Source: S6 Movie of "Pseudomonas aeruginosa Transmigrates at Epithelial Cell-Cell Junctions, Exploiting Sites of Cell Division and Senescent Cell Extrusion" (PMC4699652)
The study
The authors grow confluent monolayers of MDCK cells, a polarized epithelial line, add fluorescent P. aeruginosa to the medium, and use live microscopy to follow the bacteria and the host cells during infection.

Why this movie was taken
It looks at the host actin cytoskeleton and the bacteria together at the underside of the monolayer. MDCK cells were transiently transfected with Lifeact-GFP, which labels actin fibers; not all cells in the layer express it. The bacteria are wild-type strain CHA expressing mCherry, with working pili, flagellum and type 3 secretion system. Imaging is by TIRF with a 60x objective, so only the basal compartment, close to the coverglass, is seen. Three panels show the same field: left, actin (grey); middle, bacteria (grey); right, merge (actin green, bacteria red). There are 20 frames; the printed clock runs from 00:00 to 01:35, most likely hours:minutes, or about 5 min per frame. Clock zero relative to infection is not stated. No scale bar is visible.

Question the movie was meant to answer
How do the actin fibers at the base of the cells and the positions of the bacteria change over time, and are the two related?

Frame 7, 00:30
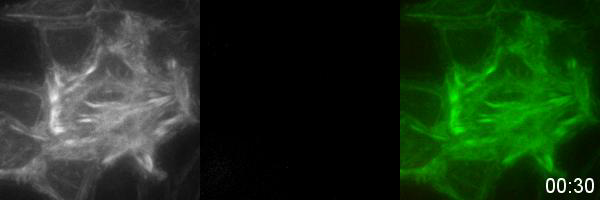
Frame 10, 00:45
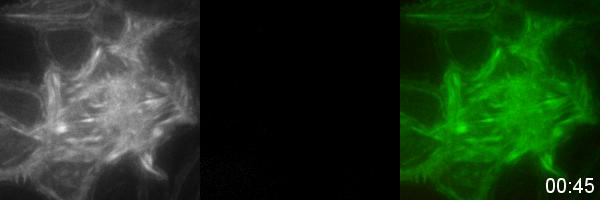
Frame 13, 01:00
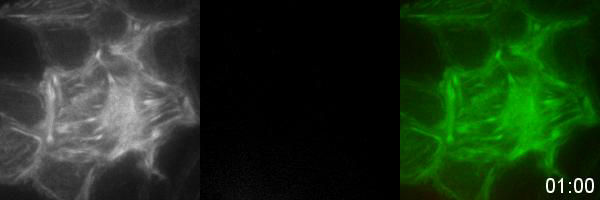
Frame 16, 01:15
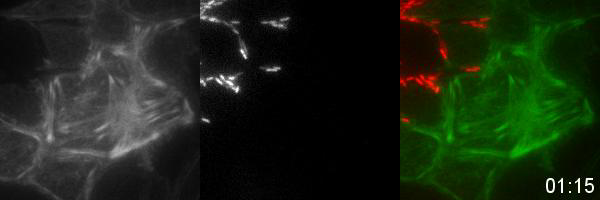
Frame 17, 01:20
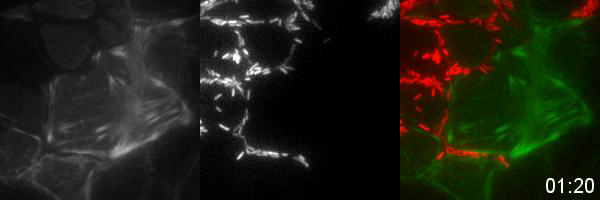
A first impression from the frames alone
The future cleft is crossed by continuous-looking fibers and meshwork, then becomes a sharp edge: possible hidden overlap of two cells. Seen: at 00:30 fibers appear to run across the place where the cleft later opens. At 00:35-00:45 meshwork spreads over it, then draws back to a sharp left edge with an actin spike at its upper tip from 00:50-01:00. At 01:25 a dark cleft runs close to that edge. Established: epithelial cells can extend cryptic basal lamellipodia under neighbors. Inference: the meshwork burst may be the right-hand cell pushing a lamella under the left one and withdrawing it, rather than cortical assembly in one cell. The withdrawal would set a tight border shortly before bacteria use it as a path. A groove in one cell is the main alternative.

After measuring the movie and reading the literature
Actin patch flares where bacteria later line up
In one filmed epithelial area, a patch of actin at the cell base flares and shifts sideways and bacteria later line up in a dark groove nearby, but the film cannot show that one cell slid under another, and the authors draw the area as a single cell.

What cannot be tested comes first. This is one event in one movie with one actin colour and no junction marker. It cannot show whether the area is one cell or two, or which cell owns the meshwork. None of the three other movies opened carries an actin label.

What is seen: at 00:25-00:30 a ridge of actin crosses the place where a dark cleft appears at 01:25. At 00:35-00:45 meshwork brightens by 24-34% locally, against 8-10% in controls at 00:35. Bright area left of the later cleft grows from 4 to 364 px and falls to 44 px by 00:55, and a sharp edge remains until 01:20. The first reader's spread-and-withdraw sequence is therefore there. The edge and the cleft match only roughly: one is nearly vertical, the other oblique, and they cross. A similar flare occurs at 00:10.

The cause is inference. A lamella growing out from the right should reach the left continuously. Instead the left patch appears disconnected and the patch centre then shifts right. One fixed stub on the left keeps its contrast, but a second, nearer the burst, drops from 55 to 34, as lifting or masking would give. The area time course also suits withdrawal. I put changing overlap at about 0.10 and ordinary basal remodelling at about 0.75.

For the cleft, the measurements conflict. For a border: actin is lost left-first with a clear step, fiber orientation differs, and rows without bacteria stay dark, although the paper says imprints refill when bacteria leave. For a groove in one cell: the authors outline one cell, bacterial signal in the cleft stays at 15-29 against 108-171 at two of two known borders, and one vinculin-labelled footprint develops long dark grooves, with label reduced under 17 of 17 measured bacteria. The borders were invaded earlier, which explains part of that difference. The fiber-continuity test detected only one of two known borders and is uninformative. I leave one cell against two at about even.

The paper reports actin loss followed by bacterial progress and bacterial imprints, but in the passages found nothing on the flare or edge. The nearest paper opened, PMC8784505, already measures growing and shrinking basal overlap between MDCK cells with two Lifeact colours. Only a link from overlap withdrawal to bacterial route would be new, and this film does not show it. A two-colour mosaic with a junction marker would decide.

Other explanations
1. Two cells, border without changing overlap (about 0.4 for the cleft). For: left half loses actin first (step 0.25 at frame 17) and fiber orientation differs on the two sides; cleft starts at a notch in the outline; rows without bacteria are still dark (0.78, n=28 rows, frame 18; 0.67, n=20, frame 19), whereas the paper says imprints refill after bacteria leave. Against: early fibers cross the line; bacterial signal in the cleft is 15.5, 29.3, 29.0 in frames 18-20 against 108-171 at 2 of 2 known borders, and by frame 20 equals the left interior, 29.9. Borders were invaded earlier, so part of this is timing. Left-first loss also occurs in the single S7 footprint.
2. Right cell slides a lamella under the left and withdraws (about 0.10). For: area time course, fading second stub, sharp edge. Against: disconnected left patch, first stub unchanged, edge crosses cleft.
3. Groove in one cell (about 0.5 for the cleft). For: authors outline one cell; S7 has long branching dark grooves, label under bacteria 0.49-0.78 of surroundings in 17 of 17 bacteria over two frames. S6 is weaker: 0.70-0.90 in 10 of 10 bacteria. Dark/bacteria correlation -0.42 to -0.49 in S6, -0.35 to -0.46 in S7. Against: dark rows without bacteria; off-cleft bacteria leave no equally long grooves.
4. Focus, gain, lateral shift or image noise as cause of the burst: about 0.15 including partial contribution; background is flat and the rise local.

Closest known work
PMC8784505 (passages opened), nearest: MDCK cells with mixed Lifeact-mCherry and Lifeact-EGFP; overlap between neighbours increases and decreases (cryptic lamellipodia). Same: cell line, probe, proposed behaviour. Differs: two colours, collective migration, no bacteria. What would be left as new is only a link from overlap withdrawal to the bacterial route, and that is not shown.
PMC4320108 (passages opened): confluent endothelium, local lamellipodia cause transient overlap.
PMC10173786 (passages opened): lamellipodia-like folds at MDCK junctions, distinct from basal cryptic lamellipodia.
PMC4699652 (source, passages opened): bacterial imprints under cells.
Abstracts only: PMC6119192, PMC7815704, PMC5865161.

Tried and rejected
Fiber continuity across the cleft: no clear dip in frames 12-17. Positive control run later: a dip at only 1 of 2 known borders (bottom border 0.02, -0.22, 0.18; left border 0.36, 0.36, 0.29, no dip), so the test cannot decide. My earlier statement that the stub test favours no lifting was one-sided; the second stub goes the other way. Footprint area: S6 about 10,800 px, S7 about 12,900 px with glow spill, not decisive. Neighbour areas could not be segmented. Groove persistence: r=0.59 over 5 min and 0.38 for frames 19-20 in S6, 0.36-0.42 over 10 min in S7, no verdict; the smooth S7 pair of frames 11-12 gives 0.34, so the measure has a high floor. Drift alone rejected.

